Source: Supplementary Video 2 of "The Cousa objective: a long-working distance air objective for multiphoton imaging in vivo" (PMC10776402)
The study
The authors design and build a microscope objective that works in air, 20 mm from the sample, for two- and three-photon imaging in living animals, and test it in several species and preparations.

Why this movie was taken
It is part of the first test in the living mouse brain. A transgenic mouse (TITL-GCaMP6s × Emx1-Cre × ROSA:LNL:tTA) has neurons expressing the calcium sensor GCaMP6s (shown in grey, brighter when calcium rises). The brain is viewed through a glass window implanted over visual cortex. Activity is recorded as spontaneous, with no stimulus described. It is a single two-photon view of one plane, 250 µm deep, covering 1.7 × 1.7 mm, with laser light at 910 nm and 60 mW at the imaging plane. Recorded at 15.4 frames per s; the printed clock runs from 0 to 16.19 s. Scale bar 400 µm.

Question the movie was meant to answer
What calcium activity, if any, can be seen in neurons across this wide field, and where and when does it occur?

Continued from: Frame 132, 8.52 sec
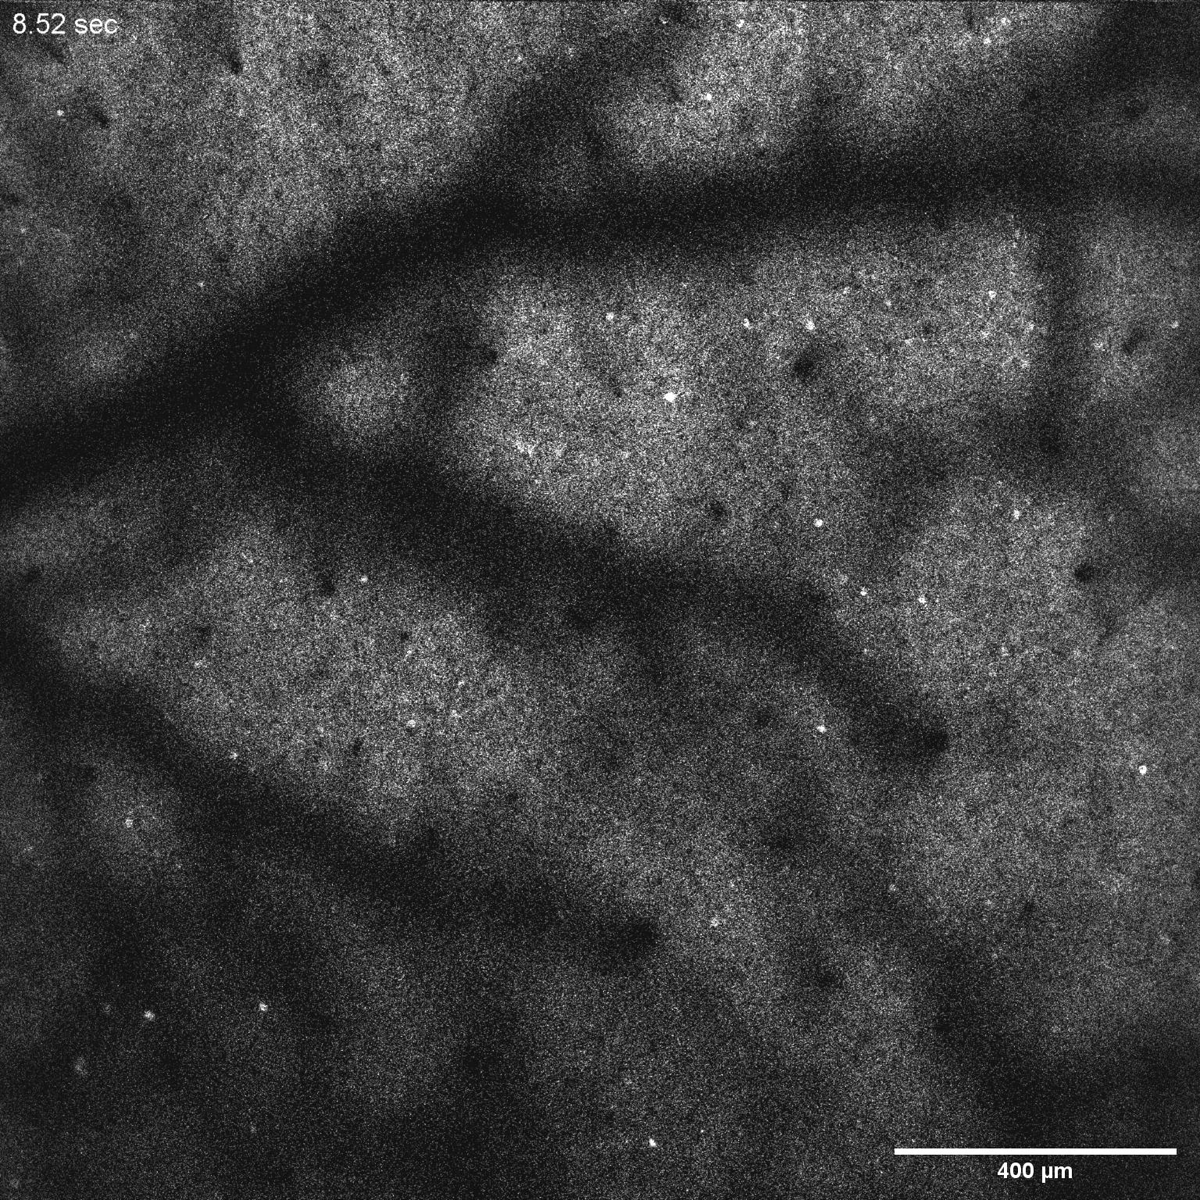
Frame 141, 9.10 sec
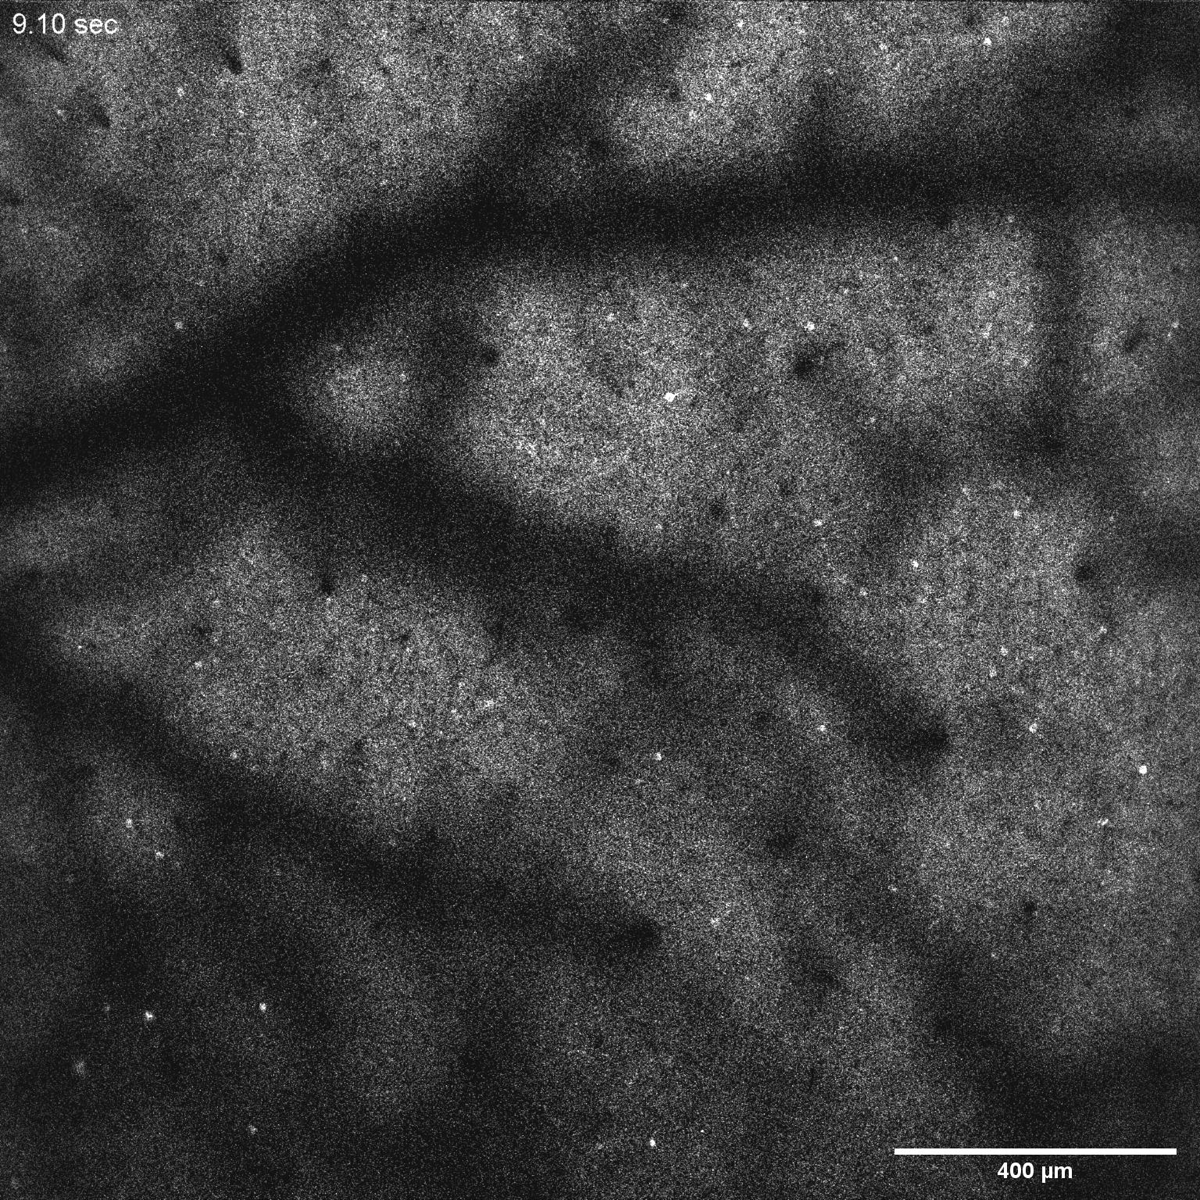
Excitatory neurons over a wide area fire in the same fraction of a second, as the neuropil starts to climb again. Between 8.71 and 8.84 s, a soma near the far part of the middle vessel and another roughly 450 µm away, between the middle and lowest vessels, both brighten, and both persist to 9.10 s. Others do the same beyond the upper vessel, below the lowest vessel and beyond the end of the middle vessel. From about 8.8 s the neuropil rises in every lit region, by 3 to 4% at 9.10 s. This near-coincidence suggests widespread shared drive, although each cell's link to it remains unproven.

Two bright neurons flanking the far part of the middle vessel dim gradually, not abruptly, over about half a second, as calcium clearance and slow GCaMP6s decay predict. One lies about 50 µm from the first new cell and overlaps with it, so one did not simply replace the other. The tissue stays in register to within about a micrometre.

The strong responder between the upper and middle vessels and the neuron near the far edge stay bright, probably through large or repeated bursts.

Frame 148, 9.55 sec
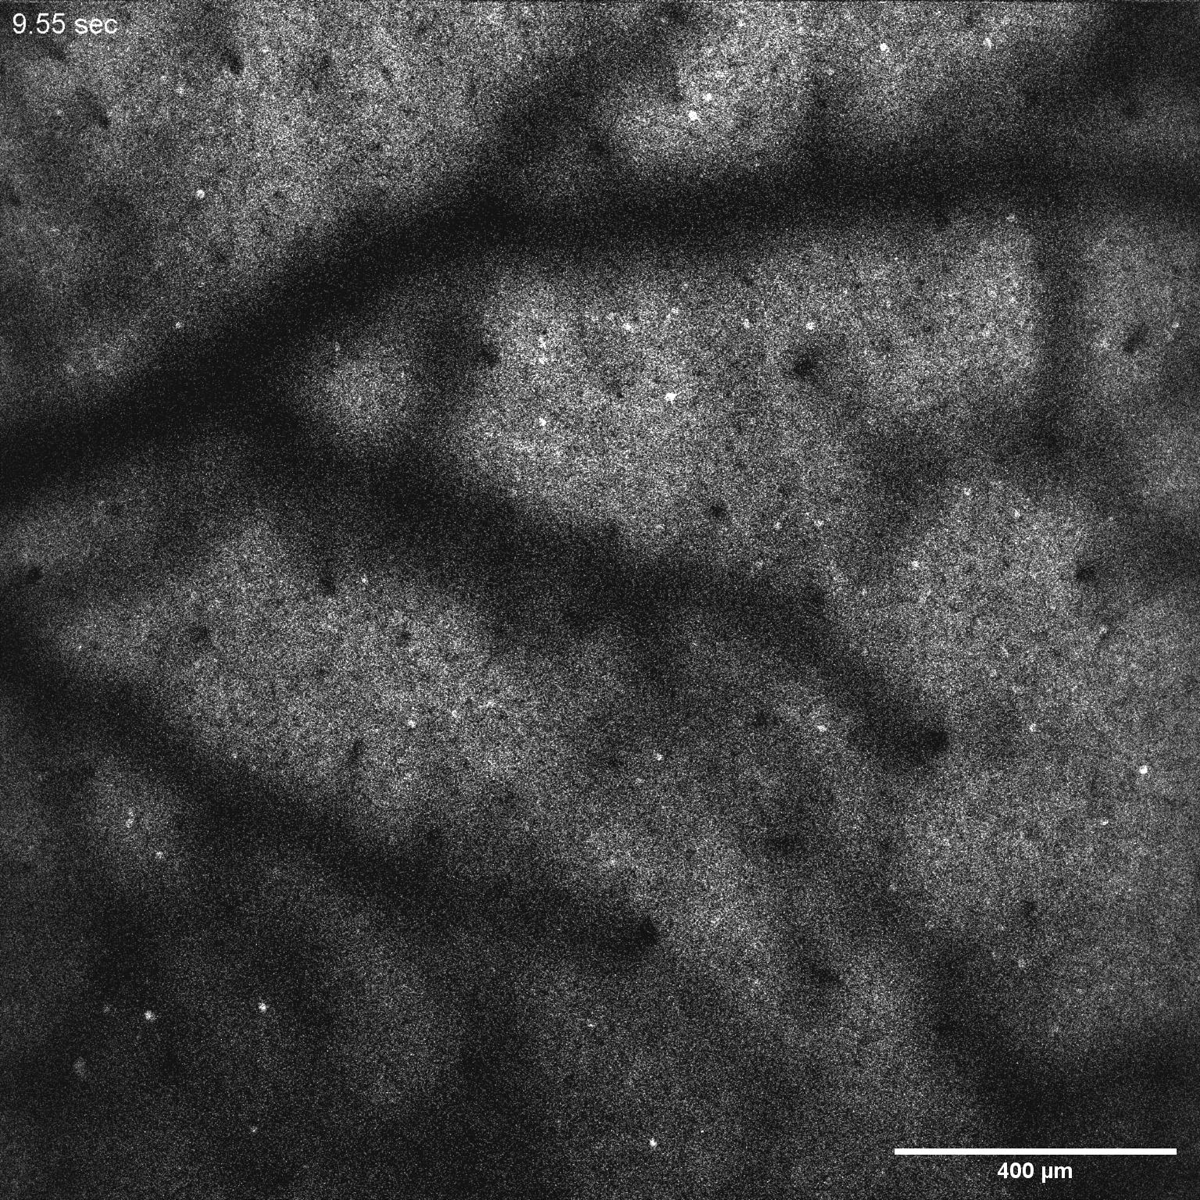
A third population surge spreads through the cortex, and excitatory neurons join it in sequence. The neuropil rises steadily in every lit region, from about 8% to 12% above its floor, strongest beyond the upper vessel and between it and the middle vessel. Unlike the sharp surge at 2.4 s this one ramps, so input to dendrites and axons probably builds over many tenths of a second.

Between the upper and middle vessels several somata brighten, two near 9.2 to 9.3 s and two more near 9.5 s, spread over roughly 350 µm; the closest of these lie about 70 µm apart. Shared input or recurrent excitation could recruit them, and their stagger of about 0.3 s is too slow for one direct synaptic step. Beyond the upper vessel another soma strengthens sharply by 9.55 s, and an isolated cell beyond the lowest vessel's tip does too, so recruitment is not confined to one patch.

The strong responder from 8.19 s stays bright, suggesting slow sensor decay after a large burst or continued spiking.

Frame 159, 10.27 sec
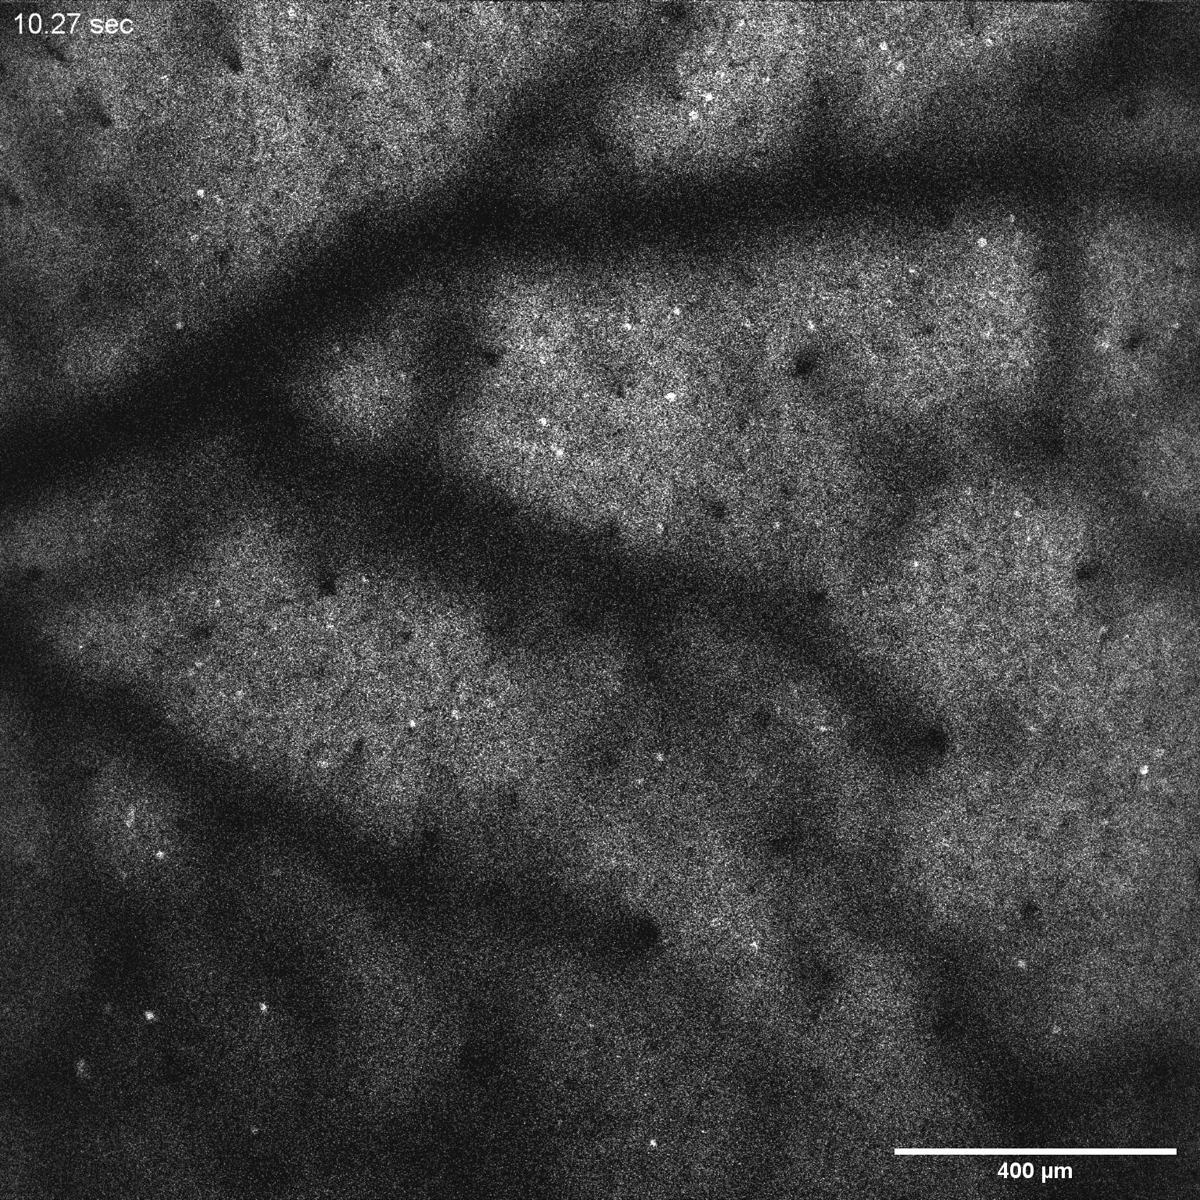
The surge crests and breaks. Neuropil reaches about 14% above its floor near 9.85 s, its highest since the recording opened and similar in every lit region, then loses nearly half of that by 10.27 s. A decline this quick after a slow climb suggests that the shared drive stopped and calcium was cleared from dendrites and axons together.

Excitatory somata burst around the crest. One below the upper vessel climbs from background to very bright between 9.55 and 10.0 s, and one beyond the upper vessel rises over the same time and is already fading by 10.27 s. On the side of the middle vessel facing the upper vessel, two somata about 140 µm apart reach their peaks near 9.7 s and then weaken. One beyond the end of the lowest vessel holds from about 9.8 s. As the neuropil falls, a soma close to the persistent bright cell near the far edge starts to brighten, so cells can still fire outside the shared rise.

The strong responder from 8.19 s remains visible about two seconds on, consistent with a large burst or continued spiking.

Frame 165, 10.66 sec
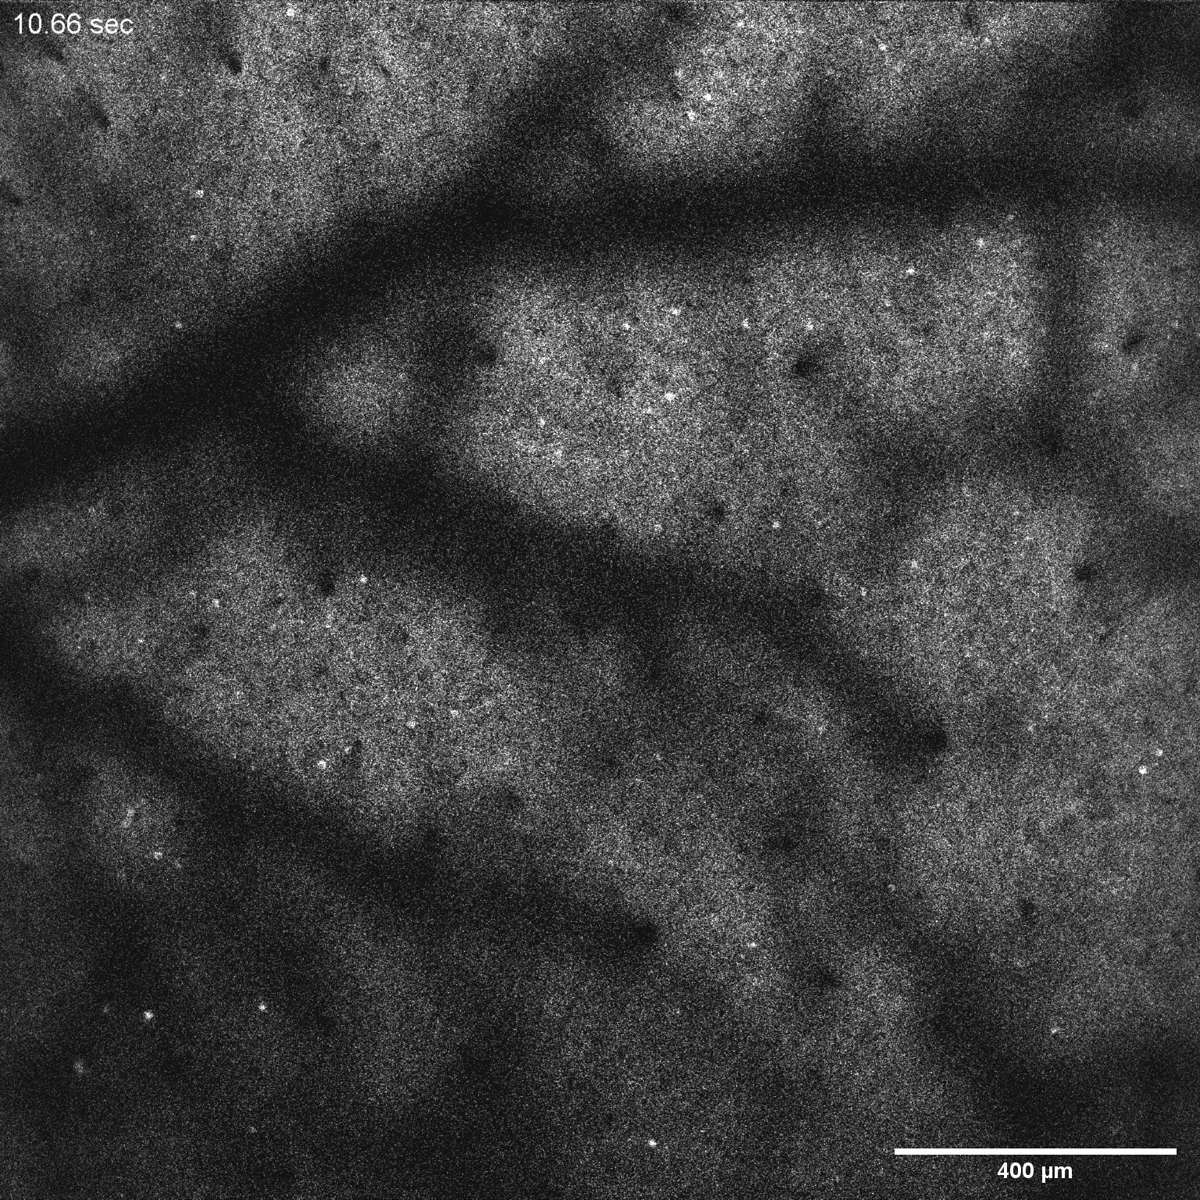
The neuropil continues to settle after the surge, and firing returns to scattered excitatory neurons. The diffuse signal falls by another 3 to 4% in most regions, as expected when calcium is cleared from many dendrites and axons after a shared event. Below the upper vessel, a soma still faint at 10.27 s brightens from about 10.34 s and holds to 10.66 s, as expected if a short burst loaded GCaMP6s with calcium. Between the middle and lowest vessels, three neurons strengthen by about 10.5 s, two of them roughly 240 µm apart. Near the far edge, one close beside the persistent cell has joined it. These rises run against the falling neuropil, so they are cell-specific rather than part of a volley.

Other somata recover over about 0.3 to 0.4 s. One near the lowest vessel, one toward the lower far side and the strong cell below the upper vessel all weaken, and calcium clearance is the simplest reason, though display averaging and movement of about a micrometre blur their timing.

The strong responder from 8.19 s is still bright after nearly 2.5 s, making continued spiking likelier than decay from one small burst.

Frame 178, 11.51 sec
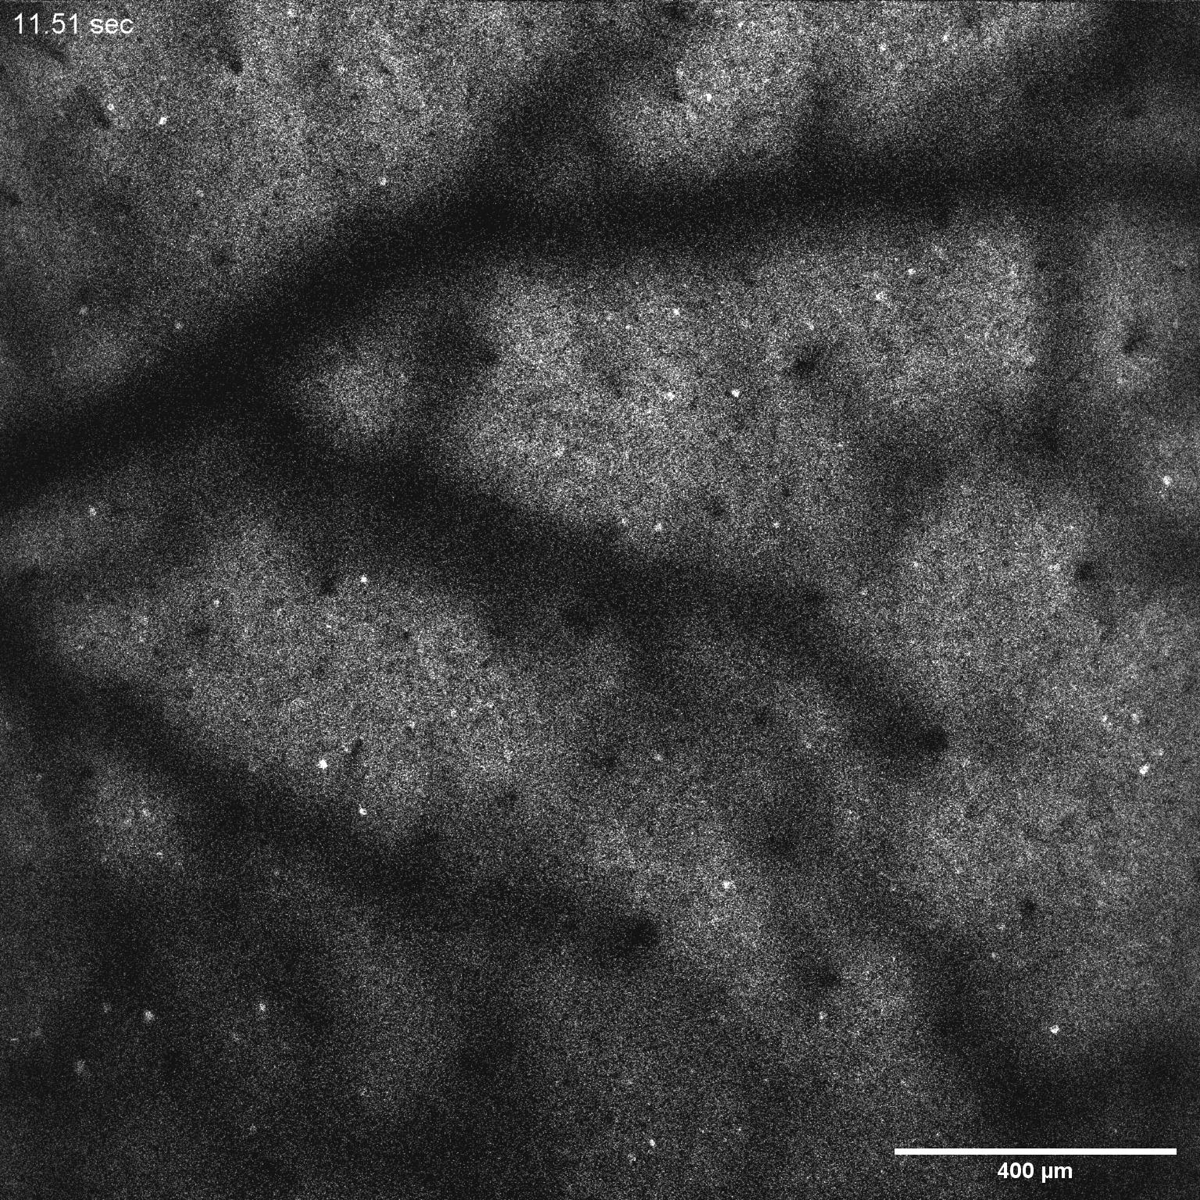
Spontaneous firing shifts to a new, widely spread set of excitatory neurons, including a local sequence near the far edge. There, one soma appears by 11.05 s and a second, about 40 µm away, by 11.25 s, both within roughly 100 µm of the persistent bright cell. Shared input or recurrent excitation could link them, but so could chance. Elsewhere a neuron between the upper and middle vessels is bright by about 11.1 to 11.25 s. One beyond the descending branch strengthens from then, and one between the middle and lowest vessels emerges by 11.38 s. These lie 600 µm or more apart. The neuropil is near its floor at first and rises again most around the tip of the lowest vessel, where another soma joins by 11.38 s; elsewhere it rises only slightly. Staggered bursts with a modest local rise fit better than a volley.

The strong responder from 8.19 s finally weakens, probably as calcium clears. Two long-steady neurons below the lowest vessel continue a slow decline that has been under way for one to two seconds. So slow and parallel a loss suits sustained firing that is tapering or a gradual drift out of the focal plane, and does not settle whether their baseline was simply high.

